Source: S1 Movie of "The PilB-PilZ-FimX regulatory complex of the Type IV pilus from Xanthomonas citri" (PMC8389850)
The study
The authors examine PilB, the ATPase that powers pilus extension, and two cytosolic proteins, PilZ and the c-di-GMP receptor FimX, using structures, binding and activity assays, and microscopy of live bacteria. Type IV pili are surface filaments that extend and retract and can drive surface movement called twitching.

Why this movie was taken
It is a check on a tagged strain used for imaging. The chromosomal fimX gene was replaced by an msfGFP-FimX fusion (label: Xac_msfGFP-FimX). This is a transmitted-light movie (bright field in the caption, phase contrast in the text), so GFP is not shown; bacteria appear as dark rods on a grey background. Cells were spotted on a thin slab of 1% KB-agar with 2 mM CaCl2 and grown about 4 to 6 h before imaging. Single panel, 68 frames, clock in hh:mm from 00:00 to 11:10, so about 10 min per frame. Scale bar 10 µm.

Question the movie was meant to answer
How do bacteria carrying the tagged FimX behave on the surface over time, individually and as a group, and do they show pilus-dependent movement?

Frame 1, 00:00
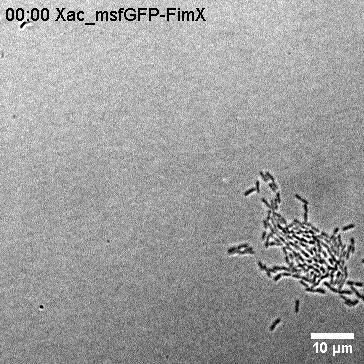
Each rod here is a *Xanthomonas citri* cell that may build Type IV pili. In twitching bacteria generally, the ATPase PilB drives pilin subunits into a filament that extends and sticks to the surface, and a retraction ATPase, usually PilT, pulls it back in and drags the cell forward. FimX binds c-di-GMP and is known to connect through PilZ to PilB, so it can couple this second messenger to pilus extension. Because msfGFP-FimX replaces the chromosomal gene, these cells should have no untagged FimX, and the movie tests whether the fusion still supports pilus-dependent behaviour.

The bacteria have already formed a microcolony of roughly a hundred cells or more. In its core, rods lie side by side in shared orientation, as growth in a confined layer tends to produce. With only 4 to 6 h on the agar, several founder cells probably contributed. The margin is ragged: end-to-end chains, probably recent siblings, project outward, and single rods and small groups sit several micrometres away on otherwise mostly empty agar. Such a loose edge fits twitching, but growth pressure or uneven deposition could also produce it. One frame cannot show movement; cells that travel, reverse or rejoin the group faster than growth could push them would support working pili.

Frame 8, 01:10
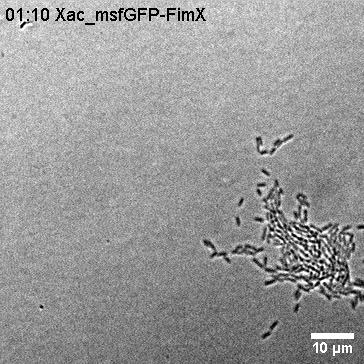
The fusion strain's cells are now both multiplying and moving, and the movement is the more informative part. The small group at the colony's upper tip advances about 10 µm in 70 min, changing from a compact cluster to an angled chain. Roughly half of this happens while a thin chain still ties the group to the colony, where growth could contribute. By 00:50 a gap has opened behind it, and the tip then gains about 4 µm more. Colony growth cannot push cells it no longer touches, and division within the group would mainly spread it around its position, so pili that extend, attach and retract are the likely cause. That would mean msfGFP-FimX still supports PilB, though a pilus-deficient control is needed.

On the left, the separate cluster lengthens outward and connects with the colony through a thin chain; growth and crawling could both contribute. A lone rod nearby turns, shifts a few micrometres and divides, whereas the pair below arises by division almost in place. Motility is therefore uneven between cells. The core stays packed and aligned while enlarging modestly.

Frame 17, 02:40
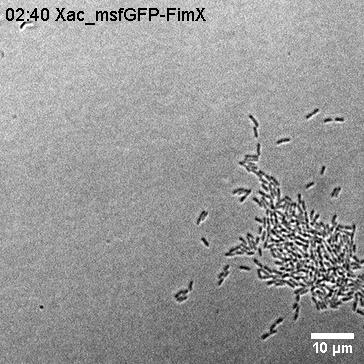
The fusion strain now disperses and regroups, which strengthens the case for working pili. The detached upper chain breaks up between 01:10 and 01:40: its leading cell travels about 10 µm outward, then stays nearly in place for the next hour and divides there. Passive drift is unlikely, because the pair below the colony holds its position and simply multiplies to a small cluster. Such bursts and pauses would fit intermittent pilus extension, attachment and retraction; whether local c-di-GMP, acting through FimX, sets them is only a guess.

Cells also travel in company. The left chain fragments, and a small group moves roughly 10 µm outward from 02:00 to 02:40, while pairs leave the upper right margin. At the upper tip, a tongue of aligned cells advances and by 02:00 rejoins the cells left behind by the broken chain, so separation is reversible. The core enlarges and fills its gaps, probably mostly by division, with crawling cells adding to the spread at its edge.

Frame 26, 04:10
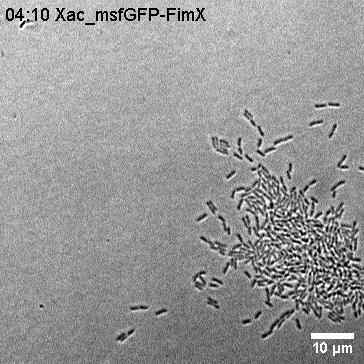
The fusion strain's cells keep breaking away as small groups, and their stop-and-go timing fits pili better than growth. The far left group crawls about 9 µm outward between 02:40 and 03:00, stays nearly in place until 03:20, then splits by 03:40; one part moves several micrometres farther while the other stays close to the split. Growth adds length steadily and could not produce this burst, so the likely cause is pili alternating between productive pulling and idle periods. Why the cells pause is unknown.

The two daughters of the leading cell that settled earlier part ways. One moves about 4 µm farther off by 03:20, then crawls roughly 7 µm back toward the colony by 04:00, a course growth pressure cannot give; its sister shifts only about 3 µm, and a neighbour divides into a short chain. Another lone cell travels outward at a nearly even pace, about 10 µm in 90 min, so not all crawling comes in bursts.

The upper tongue thins and breaks: a raft of several aligned cells stands detached by 04:00, while cells behind it join a broadening colony tip. On the left, the colony fills the cleft behind its projecting fan, probably through division plus crawling.

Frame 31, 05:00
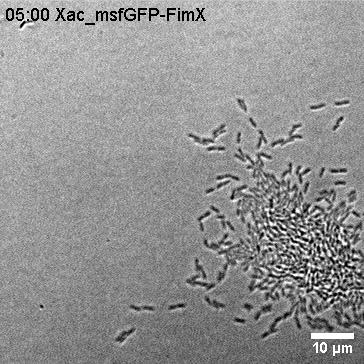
The fusion strain's cells now both scatter and seek contact, so movement is not simply outward. The detached upper raft holds together until 04:20, then breaks open by 04:30 as one cell runs about 5 µm ahead and the rest splay apart. By 04:40 the runner has nearly stopped, repeating the burst-and-pause pattern that fits pilus pulling. Near the upper right, a lone cell crawls about 5 µm back toward a short chain and joins it by 04:50; outward growth pressure cannot explain this inward course.

On the left, cells link loosely end to end into an open loop, and by 05:00 others bridge the colony's fan to a small satellite group. Pili attaching to neighbours might draw cells together, though chance meetings during crawling could do the same.

Among the distant left cells, one moves about 3 µm back toward the colony while a nearby pair barely shifts. Motility thus remains uneven as division enlarges the crowded colony.

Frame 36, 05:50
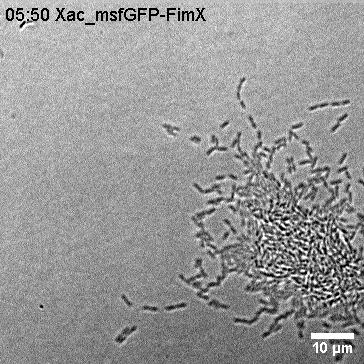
The fusion strain's margin now becomes a web of end-to-end chains, as cells crawl into contact and siblings stay together after division. By 05:50 chains arch between the upper right group and the colony, and a lone cell below the colony joins a neighbouring chain after 05:40. Loops also persist around open agar on the left. Pili gripping neighbours could hold these chains, but sibling adhesion is equally plausible.

Growth and motility can be separated here. The distant upper right pair lengthens almost in place until it forms one line, as growth alone predicts. By contrast, a raft at the upper left, formed by the earlier runner and cells that joined it, creeps about 2 µm by 05:30, then covers about 4 µm by 05:50, leaving a cell behind. This repeats the burst pattern expected of pilus pulling. The separate chain above the colony extends about 5 µm more gradually, so growth may contribute.

The core's rods no longer share the orientation seen at the start: local alignment there is roughly a third lower, and rods appear crossed. Stacking into a second layer is a likely reason, as in *Pseudomonas putida* on agar (PMC10667634), but thickness is not measured here.

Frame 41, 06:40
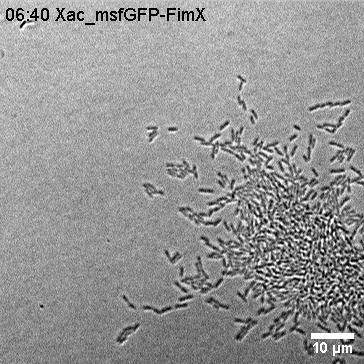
The fusion strain's marginal web breaks up into travelling rafts, showing that its cell contacts are temporary. On the left, cells first gather into aligned fingers, and the loop around open agar persists to about 06:10, then opens. Between 06:20 and 06:30 a raft of several cells separates from the colony and moves about 3 µm farther by 06:40; a smaller group beside it covers about 5 µm. Such fast travel after losing contact again fits pilus pulling rather than growth pressure. Side-by-side cells may pull together, but coordinated c-di-GMP signalling through FimX is not shown.

Elsewhere, the upper left raft creeps about 4 µm outward and leaves a cell behind, while the chain above the colony loses its link to the main mass without its tip advancing. At the upper right, cells from a chain bridging toward the colony join the outlying pair, then the bridge breaks. The distant lower left cluster only enlarges in place, so division without dispersal continues alongside movement.

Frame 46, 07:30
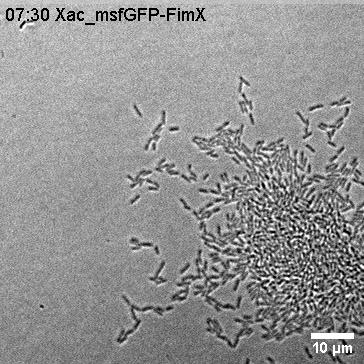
The fusion strain's detached rafts now change form as they travel, as expected if cells pull independently and hold one another only briefly. The small V-shaped group left of the colony barely moves until 06:50, then goes about 8 µm outward by 07:30, bunching into a compact cluster by 07:20 before reopening into a chain. Pili gripping neighbours could bunch the cells, but this is a guess. Further up, a small group splits by 06:50; part of it appears to join the upper left group by 07:00, while the larger raft behind strings out, so by 07:20 it forms a line trailing toward the colony, which later loosens. One cell leaves the upper left group and travels several micrometres alone, while the single rod beside it hardly shifts; flow would have moved both.

At the colony's upper edge, loose cells become dense, radially aligned tongues, probably through growth, crowding and crawling together. In the detached chain above the colony, the tip stays put while cells behind it regroup side by side. The lower left cluster, until now growing in place, links with the neighbouring chain by 07:30, where cell elongation may be enough.

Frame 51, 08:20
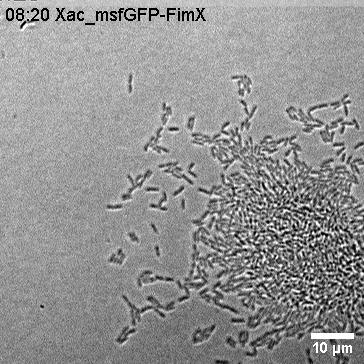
The fusion strain's small groups now bunch side by side and reopen, so contacts form and break while cells crawl. The small group left of the colony compacts again by 07:40, stays nearly in place, strings out, then splits by 08:20: a compact part lies about 6 µm farther out while a pair stays behind. Above the colony, the cells of the detached chain gather behind a nearly fixed tip into a side-by-side block by 07:50, and below the colony another detached raft compacts by 08:10. Pili gripping neighbours could draw cells together, as could capillary attraction in the surface film.

The lone upper left traveller crawls about 6 µm more, at a fairly steady pace, and ends as what looks like a dividing pair, so growth probably continues during movement. The neighbouring rod remains fixed, again arguing against flow. On the left, three stray cells rejoin the colony through a chain by 08:00.

The colony fills the clefts between its fingers, probably through division plus crawling, while its left front hardly advances.

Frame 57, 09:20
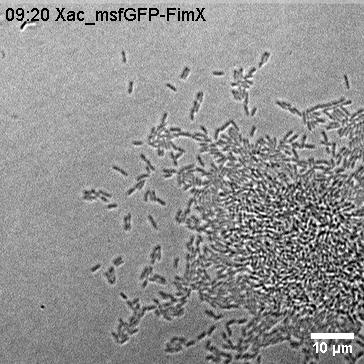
The fusion strain's sister cells again behave differently soon after dividing, so motility varies even between cells of the same age and lineage. The lone upper left traveller barely moves while its two halves bend and come apart by 08:50; one daughter then moves outward, leaving them about 7 µm apart by 09:20, while the other hardly shifts. This supports the earlier reading of a dividing pair. Division alone cannot open such a gap, so pilus pulling by one daughter is likely. In *Pseudomonas aeruginosa* FimX sits mostly at the leading pole of moving cells and at both poles of stationary ones (PMC5595344), so unequal polar machinery is possible, but this movie cannot show it.

Group behaviour continues. Two small rafts stand clear above the upper left chain by 09:00; the one that has just peeled off it moves about 5 µm farther, leaving a cell behind, while those remaining bunch together. A few strays near the colony rejoin it by 09:20. The left front advances unevenly, about 5 µm in its upper part but only 1 to 2 µm lower down, as aligned cells pack into it. The crossed, granular core now borders a paler outer band of resolvable rods, as expected of a stacked centre with a rim one cell deep.

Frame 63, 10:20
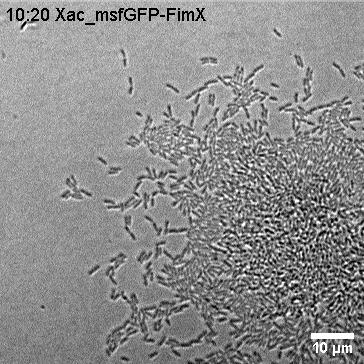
The fusion strain's motility looks like a temporary state: the upper left daughter that ran outward has now stopped, and both sisters lengthen into two-cell chains almost in place. That weakens my suggestion that unequal inheritance set their difference, since a lasting inherited bias should keep one moving.

Above the colony, a pair leaves the upper group, travels about 6 µm in 20 min and separates by 09:50. One part then stays put for 30 min, while the other crawls about 4 µm back toward the colony. Growth cannot explain that return, so pilus retraction remains likely.

Elsewhere, contact and regrouping dominate. A small raft appears between the upper groups at 10:00 and seems to merge with the central one by 10:10, which becomes a branched network touching the colony. On the left, a line of cells links the outlying group to the margin, then breaks by 10:20. Below, chains close around open agar. Pili gripping neighbours or simple cell adhesion could sustain these links.

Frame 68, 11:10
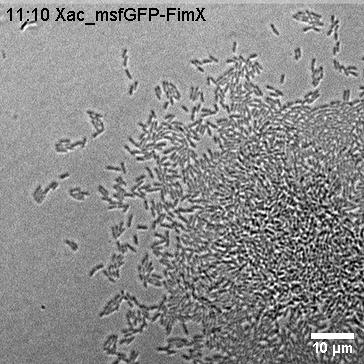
The fusion strain's cells end the movie still dispersing in rafts while also closing up the colony margin, and both run too fast for growth alone. A raft juts from the upper left group by 10:40, detaches by 11:00 and splits in two by 11:10, its lead about 12 µm farther out. At the upper right, another raft covers about 10 µm by 11:00, then slows, repeating the burst pattern expected of pilus pulling. The stopped sister chains only lengthen in place.

At the upper right margin, a loop around open agar fills between 10:40 and 10:50, leaving a packed front with edge cells lying along it. Division could hardly fill it in ten minutes, so crawling probably contributes more to such filling than I suggested earlier.

Overall, msfGFP-FimX cells show intermittent, reversible movement, alone and in groups, as expected if the fusion supports PilB. Confirming pilus dependence needs a pilus-deficient control, and FimX's position is not visible here.

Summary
*X. citri* cells carrying msfGFP-FimX divide and crawl at once, so the colony grows while its margin keeps shedding and recapturing cells. In twitching bacteria generally, PilB extends pili that attach and are then retracted; FimX can link c-di-GMP to PilB through PilZ. At 00:00 a microcolony of about a hundred cells had a ragged edge. By 01:00 a group had pulled clear of it, and by 04:10 small rafts and pairs lay scattered around a larger, crowded core. From 05:00 to 06:40 cells joined into chains and loops, then broke apart into travelling rafts, while rods in the core lost their shared orientation, probably by stacking. From 07:30 to 09:20 groups bunched, reopened, split and rejoined the colony, while some isolated cells only divided in place. By 11:10 the colony filled much of the field, its left margin roughly 25 to 35 µm farther out, with rafts still moving beyond it and a packed front at the upper right. Division supplies the cells; crawling, probably pilus-driven, distributes them.

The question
The movie answers this partly. It clearly shows the behaviour: tagged cells move intermittently, alone and in rafts, separate from the colony and return. Strong examples are the group advance from 02:40 to 03:00, the single cells crawling inward by 04:00 and 04:50, the detached raft at 06:20–06:40, the sister separation by 09:20, and the raft leaving by 11:10. Growth cannot explain bursts without contact or returns, and stationary neighbours argue against flow. Twitching with a functional fusion is therefore likely. Pilus dependence is not proved: pili are invisible, and no pilus-deficient, *fimX*-deletion or untagged strain is shown. FimX's location is also unseen here; in the study's fluorescence movie of this fusion (S5 Movie), bright foci mark the outward-facing poles of many cells at the advancing edge, where pulling would be expected.

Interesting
1. Sister cells diverged twice: by 03:20 one had moved off while the other hardly shifted, yet by 04:50 the slower one crawled too; by 09:20 one of a second pair had moved several micrometres, then by 10:20 both stayed put. Motility may be a transient state set by c-di-GMP or pilus number. The differences are clear, but these are two pairs and the cause is a guess. Track many lineages with a c-di-GMP reporter and labelled pili.

2. Rafts repeatedly compacted, reopened and split (07:20–08:20). Pili gripping neighbours could bunch cells; capillary attraction or adhesion could too. I am confident of the pattern, not the mechanism. Compare retraction mutants, adhesin mutants and wetter or drier agar.

3. By 11:10 the upper right margin was a smooth, packed front with edge cells lying along it, although rafts were still moving ahead of it, while the left stayed ragged. Crowding may suppress dispersal locally, or the surface film may confine cells. The contrast is clear, the cause uncertain. Image whole colonies, vary moisture, and compare fronts in pilus-deficient cells.

